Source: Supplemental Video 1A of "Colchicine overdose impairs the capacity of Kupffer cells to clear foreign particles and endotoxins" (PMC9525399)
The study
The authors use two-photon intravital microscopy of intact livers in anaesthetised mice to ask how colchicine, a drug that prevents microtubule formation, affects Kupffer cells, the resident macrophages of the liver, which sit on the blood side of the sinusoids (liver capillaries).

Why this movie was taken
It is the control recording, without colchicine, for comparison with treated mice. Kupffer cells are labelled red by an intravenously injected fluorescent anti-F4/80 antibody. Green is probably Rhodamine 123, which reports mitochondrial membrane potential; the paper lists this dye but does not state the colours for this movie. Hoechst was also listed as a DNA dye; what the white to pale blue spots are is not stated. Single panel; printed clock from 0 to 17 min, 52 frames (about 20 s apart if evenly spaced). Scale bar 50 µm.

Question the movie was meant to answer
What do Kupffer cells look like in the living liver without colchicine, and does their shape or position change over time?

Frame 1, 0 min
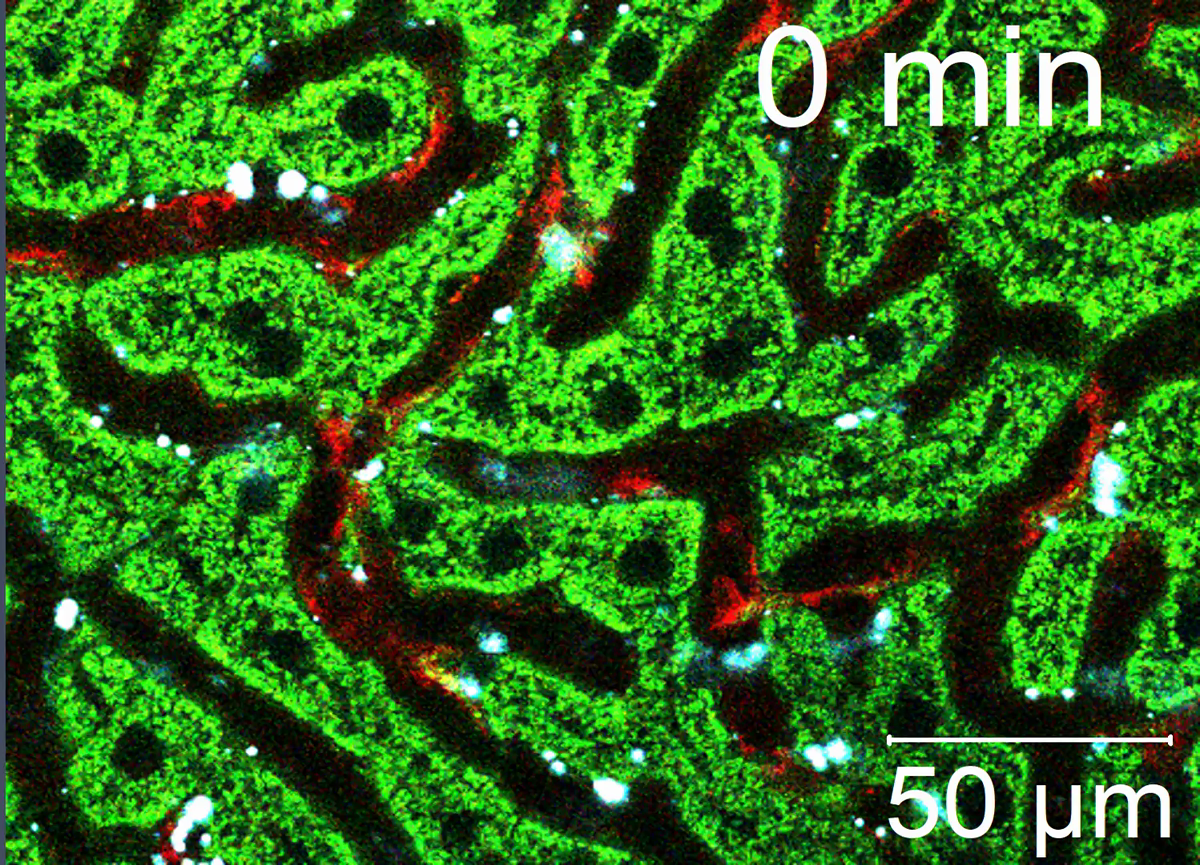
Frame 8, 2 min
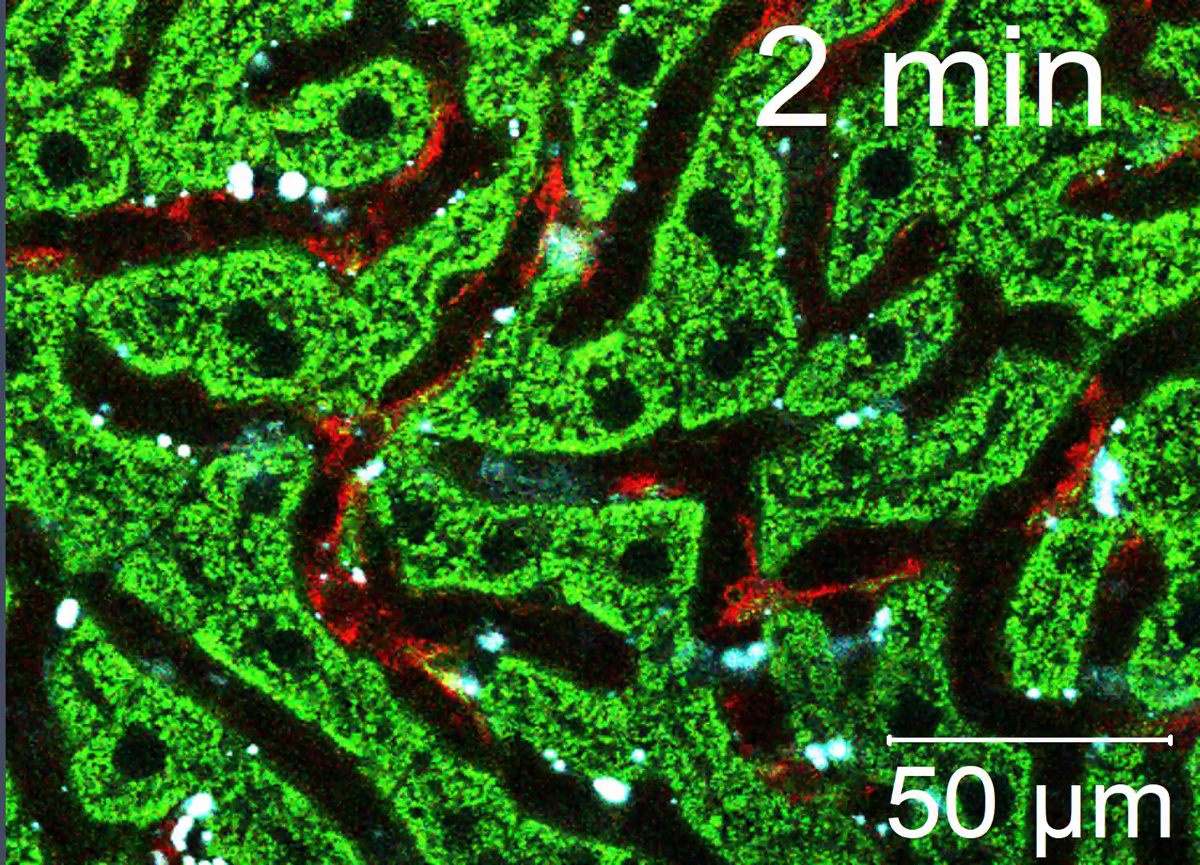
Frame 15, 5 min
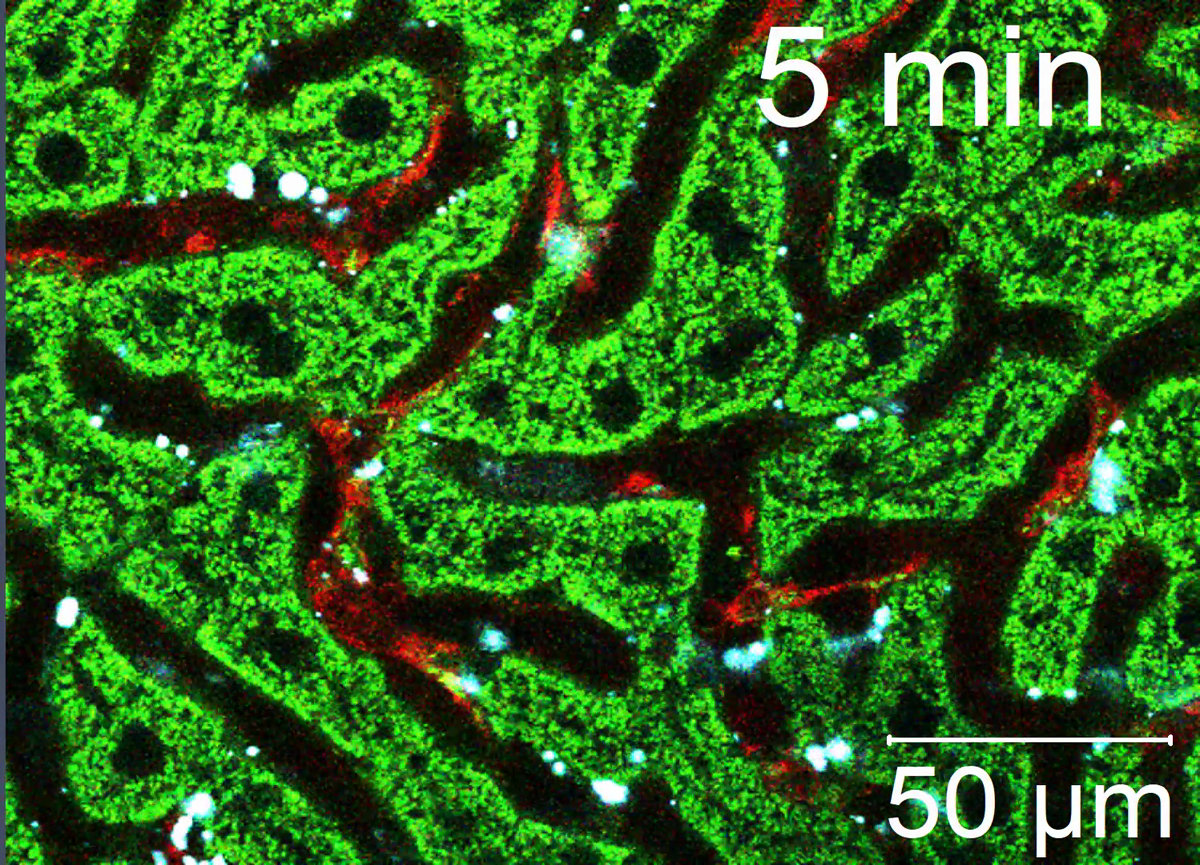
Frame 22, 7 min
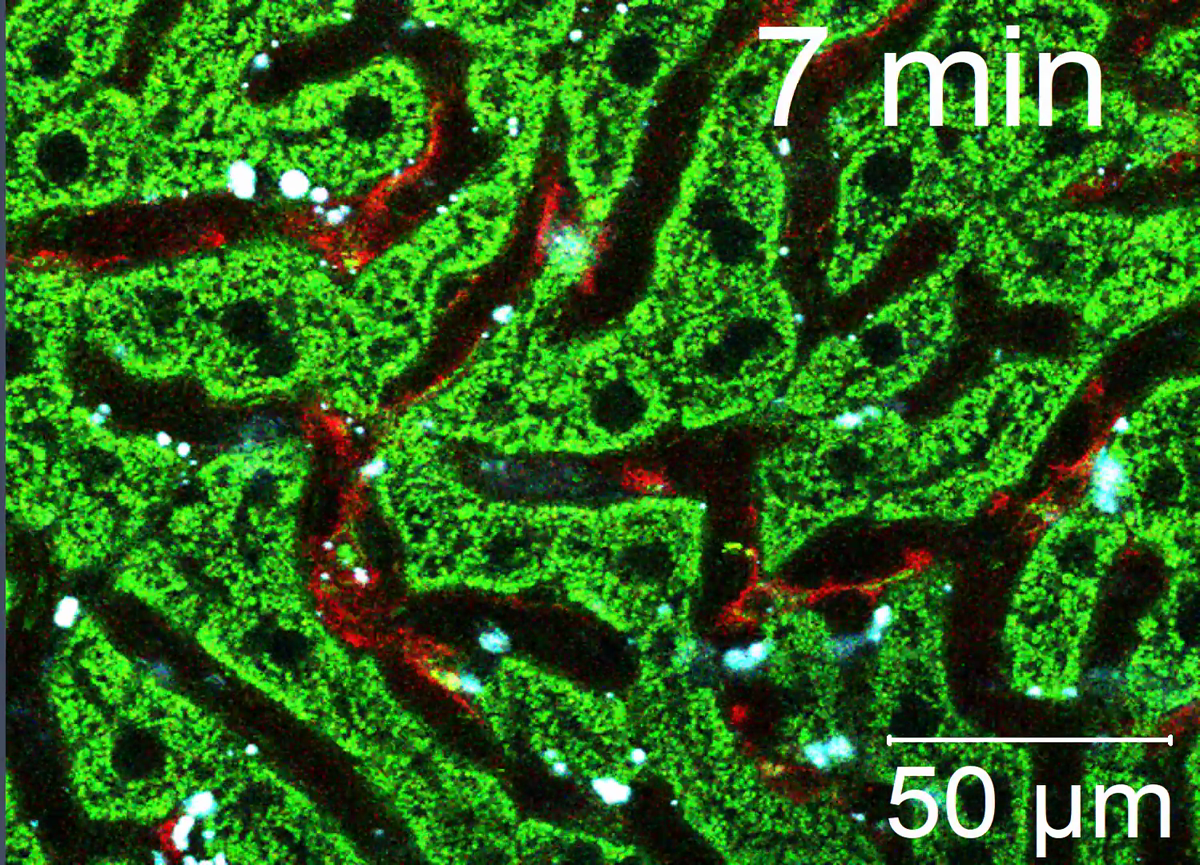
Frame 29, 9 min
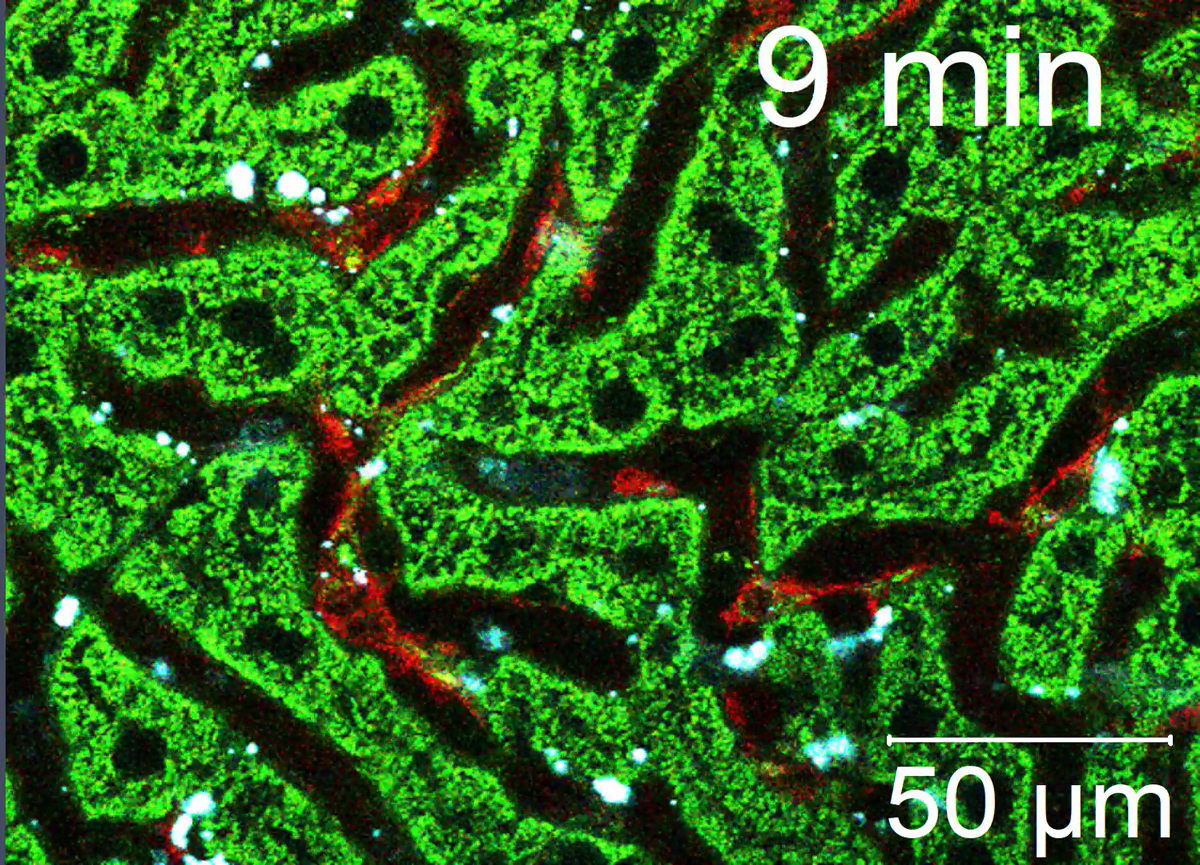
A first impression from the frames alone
Kupffer cell sheet closes into a 4 µm ring that narrows and moves inward. An F4/80-labelled sheet arches into the lumen, closes within about one frame into a ring, narrows and merges with the body in about 2.5 min. Order, speed and inward direction fit a closing ruffle or cup, and the slow depth drift does not easily explain them. It could be fluid uptake by a resident Kupffer cell in the undisturbed liver. Whether the ring encloses plasma is not visible.

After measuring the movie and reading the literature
Liver macrophage membrane fold closes into shrinking ring
Once, in one resident macrophage of a living untreated mouse liver, a thin membrane fold in the blood space was seen to become a closed ring about 4 µm wide that narrowed and moved toward the cell; whether it sealed in depth or swallowed fluid could not be tested.

What is missing comes first: one optical plane, no fluid tracer and no actin marker, so sealing, plasma uptake and internalisation cannot be tested here. The count is one clear event, in one cell.

Within that limit the event is real in the image. Kupffer cells hold the sinusoid wall and wave thin protrusions in the blood. At the corner where a sinusoid meets its side branch, one cell showed an open F4/80-positive arch in frame 4 and a closed ring in frame 5. Circle fits gave 4.4, 3.9, 3.5, 3.3, 3.3 and 3.3 µm in frames 5 to 10, and the centre moved about 1.5 µm toward the body. Tissue around it shifted by at most 0.5 pixel. A blind scan ranked these six frames first and gave no convincing second event.

Other measurements go against a complete swallowing event. Narrowing stops at frame 8, and the ring's interior brightens. The ring is lost as a dark 5 µm disc, probably the nucleus, comes into view beside it: red there falls from 153 to 71 between frames 11 and 13, and red in the lumenal part of the cell also drops. The section through the cell changed. The first reader's 'merges with the body' may equally be a ring leaving the plane.

None of five other movies opened shows the whole sequence. The LysM control has a smaller ring on the sinusoid wall that ends as a filled disc, as a sphere's cap might, but it is already a ring when first measured, does not narrow, and may be two structures. Colchicine cells carry ring-like outlines at three checked sites, seen in 51, 14 and 41 of 52 frames; other candidates were not followed, so no treatment difference is claimed.

The likeliest reading is a ruffle curving into a cup-like ring (about 55%); the main rival is a curled sheet or tube cut by the plane (about 33%). Cultured macrophages form circular ruffles that close and move inward, and sealing has been verified there in three dimensions. What would be new is only the setting: a Kupffer cell in the living liver.

The source paper reports motile protrusions but, in the passages, captions and Fig. 4 that I opened, no ring or fluid uptake. Open-literature searches found no Kupffer-cell match, which is not proof of absence. Fast z-stacks with injected dextran would decide it.

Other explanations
1. A curled sheet, fold or hollow tube crossing the single plane, with no sealed compartment: about 33%. For: single plane, 20 s sampling, other protrusions of the same cell changing each frame, section change at frames 11-13 and fall in total red, diameter plateau. Against: ordered arch, closure, narrowing and displacement while surrounding tissue is stable. Not excluded.
2. Phagocytic cup around an unlabelled platelet or particle: about 7%. For: suitable size (general knowledge). Against: no object is seen; an unlabelled one would be invisible.
3. Bleb or pre-existing vacuole: about 3%. For: colchicine cells carry ring-like outlines. Against: here an open arch comes first.
4. Tissue drift, duplicate frames or noise: about 1%.
5. Nucleus: about 1% for frames 5-10, as the ring lies in the lumen, begins open and moves. It is the likely source of the later 5 µm disc.

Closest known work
Nearest: PMC4310286 (opened). In cultured macrophages M-CSF induces marginal ruffles that become circular cups, close into a macropinosome and move toward the cell centre. Same: sheet, circular outline, inward direction. Differs: stimulated cultured cells, molecular markers. Left as new: only one ring of this form on a Kupffer cell in living liver, without proof of uptake.
PMC8355319 (opened in passages): 122 macropinosome formations mapped in three dimensions in cultured macrophage types, with closure verified. Same kind of event; closure in depth is what is missing here.
PMC4823870 (abstract only): constitutive macropinocytosis in macrophages; no Kupffer ring.
PMC5962816 (abstract only): macropinosomes imaged in Drosophila embryos with dextran; different animal and cells.
PMC12895045 (abstract only): haemoglobin uptake by liver sinusoidal endothelium by macropinocytosis; same vessel, other cell.
PMC9525399 (source, opened in passages): motile protrusions, no ring.
No matching Kupffer-cell report was found in openly licensed titles and abstracts; this is not proof of absence.

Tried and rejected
Second event in the main movie: none of the lower candidates inspected was convincing.
LysM scan: 685 candidates, of which three tracks checked by eye were round cells with dark lobes, probably leukocytes, so no rate was taken. LysM wall ring: already ring-shaped when measured in frame 24; diameters scatter from 1.3 to 2.2 µm with no trend; centre jumps 12 px between frames 26 and 27, so it may be two structures. It is not a full repeat.
Colchicine: the three checked sites gave rings in 51, 14 and 41 of 52 frames, the first a dark disc in a round cell; the 14-frame site is intermittent. The remaining candidates were not tracked, so transient rings are not ruled out and no treatment claim is made.
Interior brightness as a plasma test: uninformative without a tracer.
Movie 3A early frames: no clear closing ring seen, but sampled by eye only.

